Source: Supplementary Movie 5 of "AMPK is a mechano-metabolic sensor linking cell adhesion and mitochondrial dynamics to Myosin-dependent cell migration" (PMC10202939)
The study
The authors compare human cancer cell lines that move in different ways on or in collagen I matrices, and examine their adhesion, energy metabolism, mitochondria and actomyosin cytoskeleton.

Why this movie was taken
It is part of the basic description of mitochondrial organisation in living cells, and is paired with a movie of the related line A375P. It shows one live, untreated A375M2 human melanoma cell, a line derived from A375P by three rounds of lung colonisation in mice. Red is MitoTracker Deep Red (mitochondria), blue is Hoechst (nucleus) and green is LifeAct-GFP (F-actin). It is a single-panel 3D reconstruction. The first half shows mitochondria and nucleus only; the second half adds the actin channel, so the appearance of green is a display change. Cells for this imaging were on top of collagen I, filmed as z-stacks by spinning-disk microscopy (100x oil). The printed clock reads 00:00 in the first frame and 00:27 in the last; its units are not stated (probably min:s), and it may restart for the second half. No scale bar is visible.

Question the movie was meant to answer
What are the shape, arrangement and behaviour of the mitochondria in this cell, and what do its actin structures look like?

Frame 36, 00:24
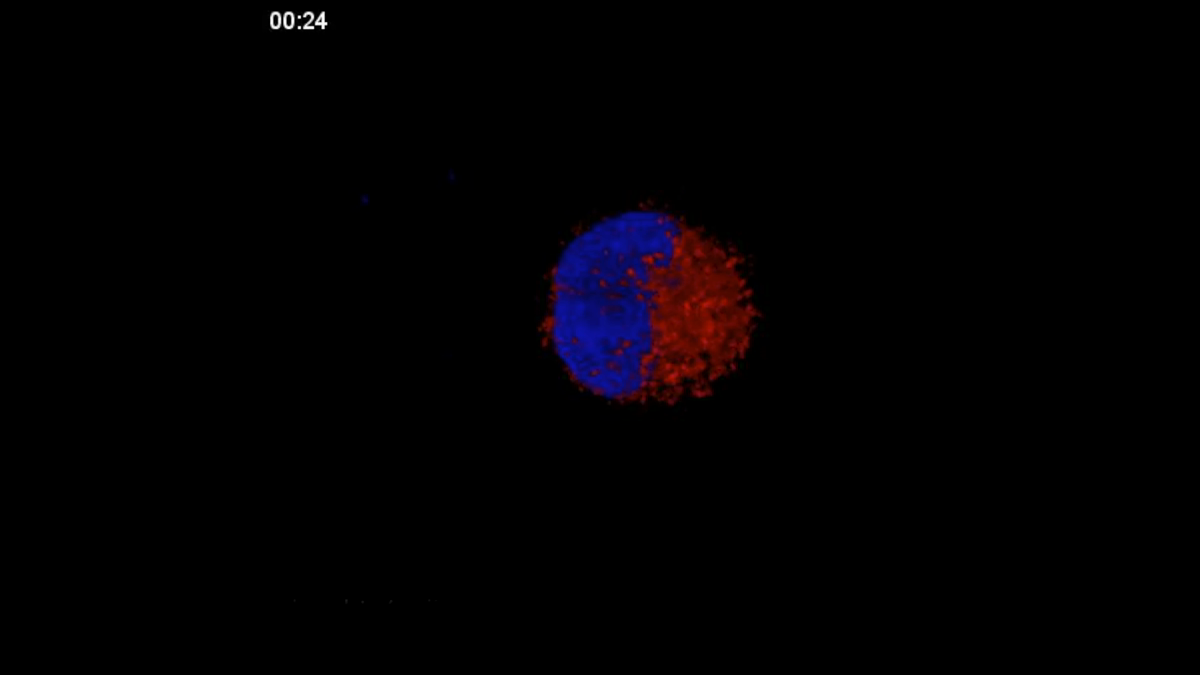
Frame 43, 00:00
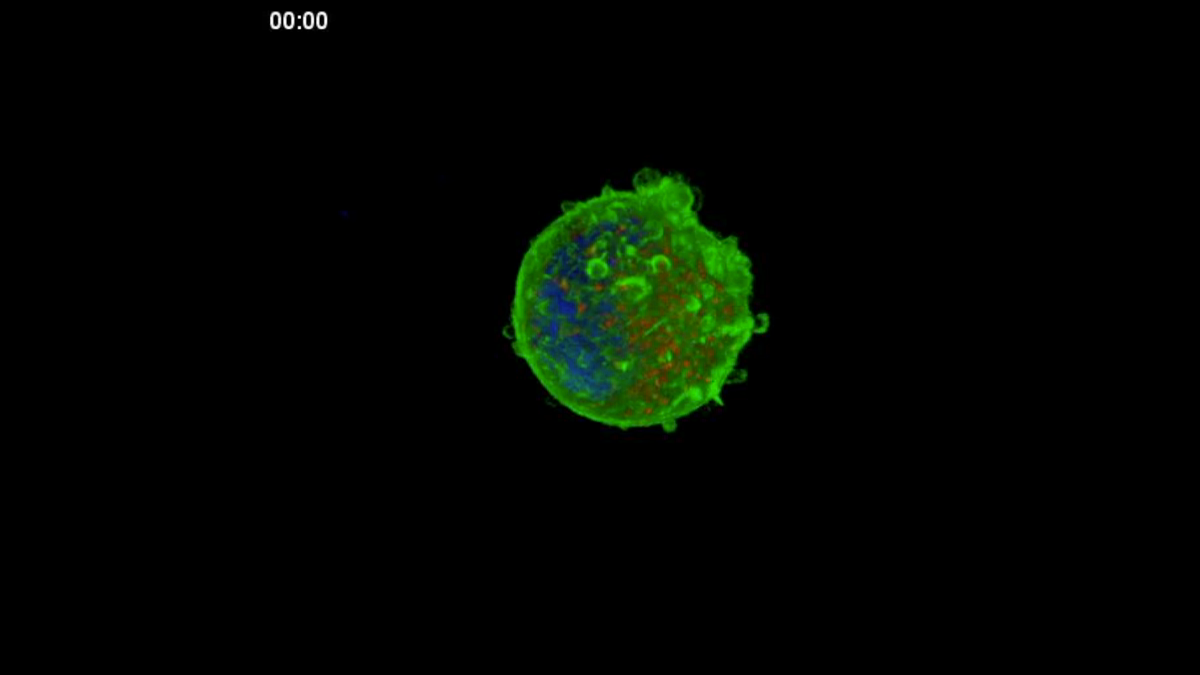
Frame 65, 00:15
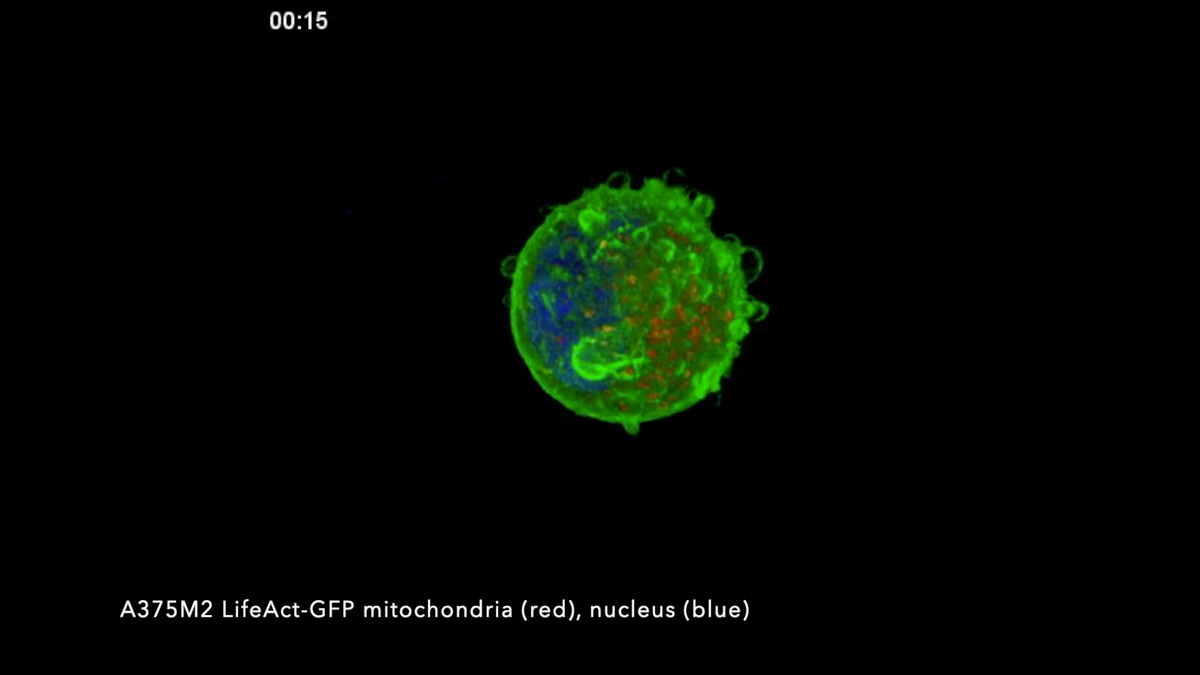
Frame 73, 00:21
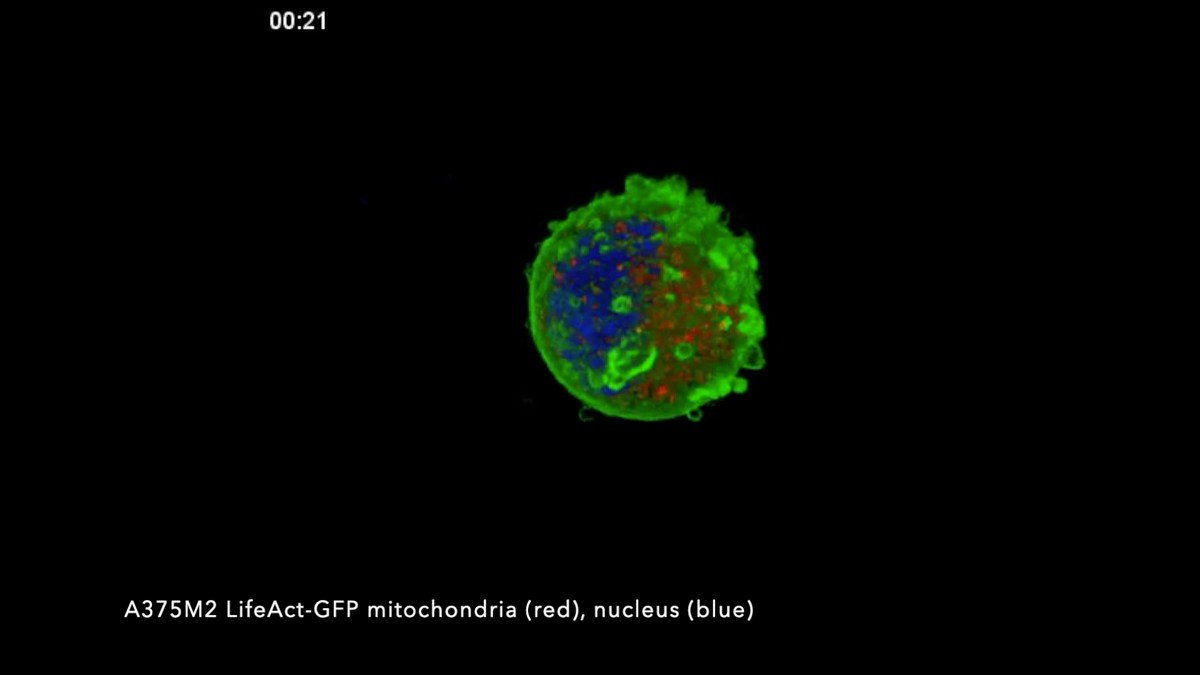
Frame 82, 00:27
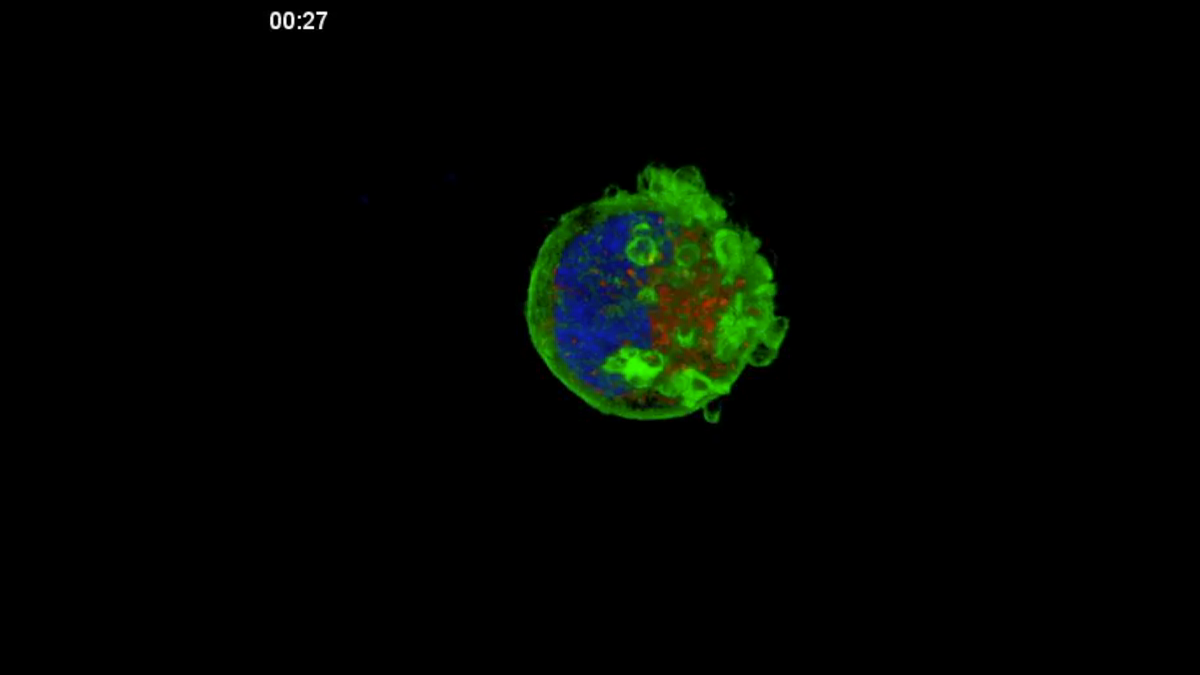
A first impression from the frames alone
Blebs turn over but stay biased to the mitochondria-rich half and return to similar sites. In all four actin images the F-actin-rimmed blebs lie mainly on the side holding the mitochondrial cap (about 75-95 per cent of bleb area in the notes), while the cortex beside the nucleus stays mostly smooth. The upper and far-edge clusters of the first actin image are replaced by lower bumps and then stand in nearly the same places in the last. Individual blebs do not persist, so something longer-lived than a bleb seems to mark the sites. Weak membrane-cortex attachment, high local myosin II tension, available cytoplasm or nearby ATP could all do this; choosing among them is inference.

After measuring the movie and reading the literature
Lopsided blebbing in one cell; mitochondrial link untested
In one rounded melanoma cell, the outline bulges (blebs) stay mostly on one side in four of four snapshots, but that side is turned about 40-65 degrees away from the mitochondria, large actin features also sit over the nucleus, and nothing tests whether mitochondria or a memory of old sites decides where blebs form.

The tests this claim needs cannot be run: there is one cell, no second A375M2 movie, no whole-surface data, no membrane, ezrin, myosin or ATP image, and nothing that moves mitochondria. The test that could be run came out against a specific mitochondrial link. Choosing one axis at random for all four images, a quarter of axes do as well as the mitochondrial one, and the best axis is 24 degrees away.

What is seen is a lopsided outline. In four of four actin images of one cell, 75 to 81 per cent of the protruding area lies on the mitochondrial half, and the quadrant facing the nucleus holds 1 to 8 per cent against 25 for an even spread. This holds over 16 settings.

Three parts of the claim are weaker. The mean bleb direction is 40 to 66 degrees off the mitochondrial axis. The nuclear side is smooth only at the rim: on the visible face the largest interior actin feature lies over the nucleus in three of four images. And return to sites is not shown: the top cluster is occupied in all four images, and the first and last images resemble each other no more than the first and third. Turnover of outline blebs is likely, but time is unreadable, because the same stack is stamped 00:00 in one half and 00:06 in the other. Rim actin on the nuclear side also dims later, so depth or rendering changes contribute.

Cause is untested. I favour ordinary bleb polarity with an off-centre nucleus. A review describes linker-rich, bleb-poor rears, with ezrin in melanoma cells; A375M2 cells under confinement make polarised blebs with ezrin at the base. In the source paper, traction of an A375M2 cell is concentrated at one side over several minutes. Against a rule that blebs follow mitochondria, control A375M2 stills bleb around much of the edge and a mitofusin-depleted cell blebs opposite its mitochondria. One other depleted cell goes the expected way. These stills were judged by eye and not counted.

The source paper does not report bleb position in the text, figures and supplements opened. Neither of the two other movies opened has a rounded blebbing cell. What remains is one cell showing a known kind of polarity, loosely on the mitochondrial side; a many-cell measurement is needed before any more is claimed.

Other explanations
1. Mitochondria or nearby ATP set the sites. For: 0.75-0.81 of outline area on that half; the Suppl. Fig. 7e siMFN1/2 WM983A cell also appears to have an off-centre nucleus with mitochondria and its boxed bleb on the other side (small still, by eye). Against: 40-66 degree offset and 25 per cent of random axes as good; features over the nucleus; Fig. 7b siMFN1/2 A375P cell blebs opposite its main mitochondrial arc; the paper links amoeboid behaviour with low ATP. No displacement or ATP imaging exists. 0.07.
2. Site memory. For: 43-82 active-sector correlation 0.67. Against: 43-73 equal, 65-82 only 0.20, top cluster never vacated. 0.07.
3. Projection, depth or rendering. A 2D outline samples one rim; nucleus-side rim actin falls 125, 119, 111, 93 and lower-left 116, 113, 106, 84 while upper-right goes 120, 116, 123, 134. Does not explain the bias already present in frame 43. 0.15 as main cause.
4. Contact with collagen on one side. Collagen is not imaged. 0.12.
Remainder 0.04 for other causes.

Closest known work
Nearest opened: PMC9337749 (passages), review of bleb positioning. Same: polarised blebbing with linker-rich, bleb-poor rears, citing Lorentzen 2011 for melanoma. Different: the passages read do not relate blebs to mitochondria. PMC13364714 (passages): A375M2 with polarised leader blebs under 3 um confinement, ezrin and CD44 at the bleb base, and a separate round-transient-bleb class. Same: line and bleb polarity. Different: confined leader blebs; no mitochondrial result in matched passages. PMC5532237 (opened, a check: words nucleus, same site, previous bleb, consecutive, mitochondri not found; abstract): geometry predicts bleb sites in Dictyostelium. PMC4328143, PMC8423822: abstracts only. Lorentzen 2011 was not found by search and not read. Searches on mitochondria with blebs (19, 31) and blebs opposite the nucleus (38) gave no direct match, open papers only. Left as new: only one cell in which a known kind of polarity lies loosely on the mitochondrial side.

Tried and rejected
Opening-based outline: swallowed large clusters and failed for frame 82 at thresholds 60 and 80; replaced by a robust low-order outline, checked over 16 settings. Printed clock for bleb lifetimes: rejected, same stack carries different times. Green-texture correlation 0.24-0.32 at best shift: cannot decide bleb persistence. Interior feature over the nucleus as one lasting bleb: similar place in three images, identity not established. First crop cut the cell; replaced in a check.

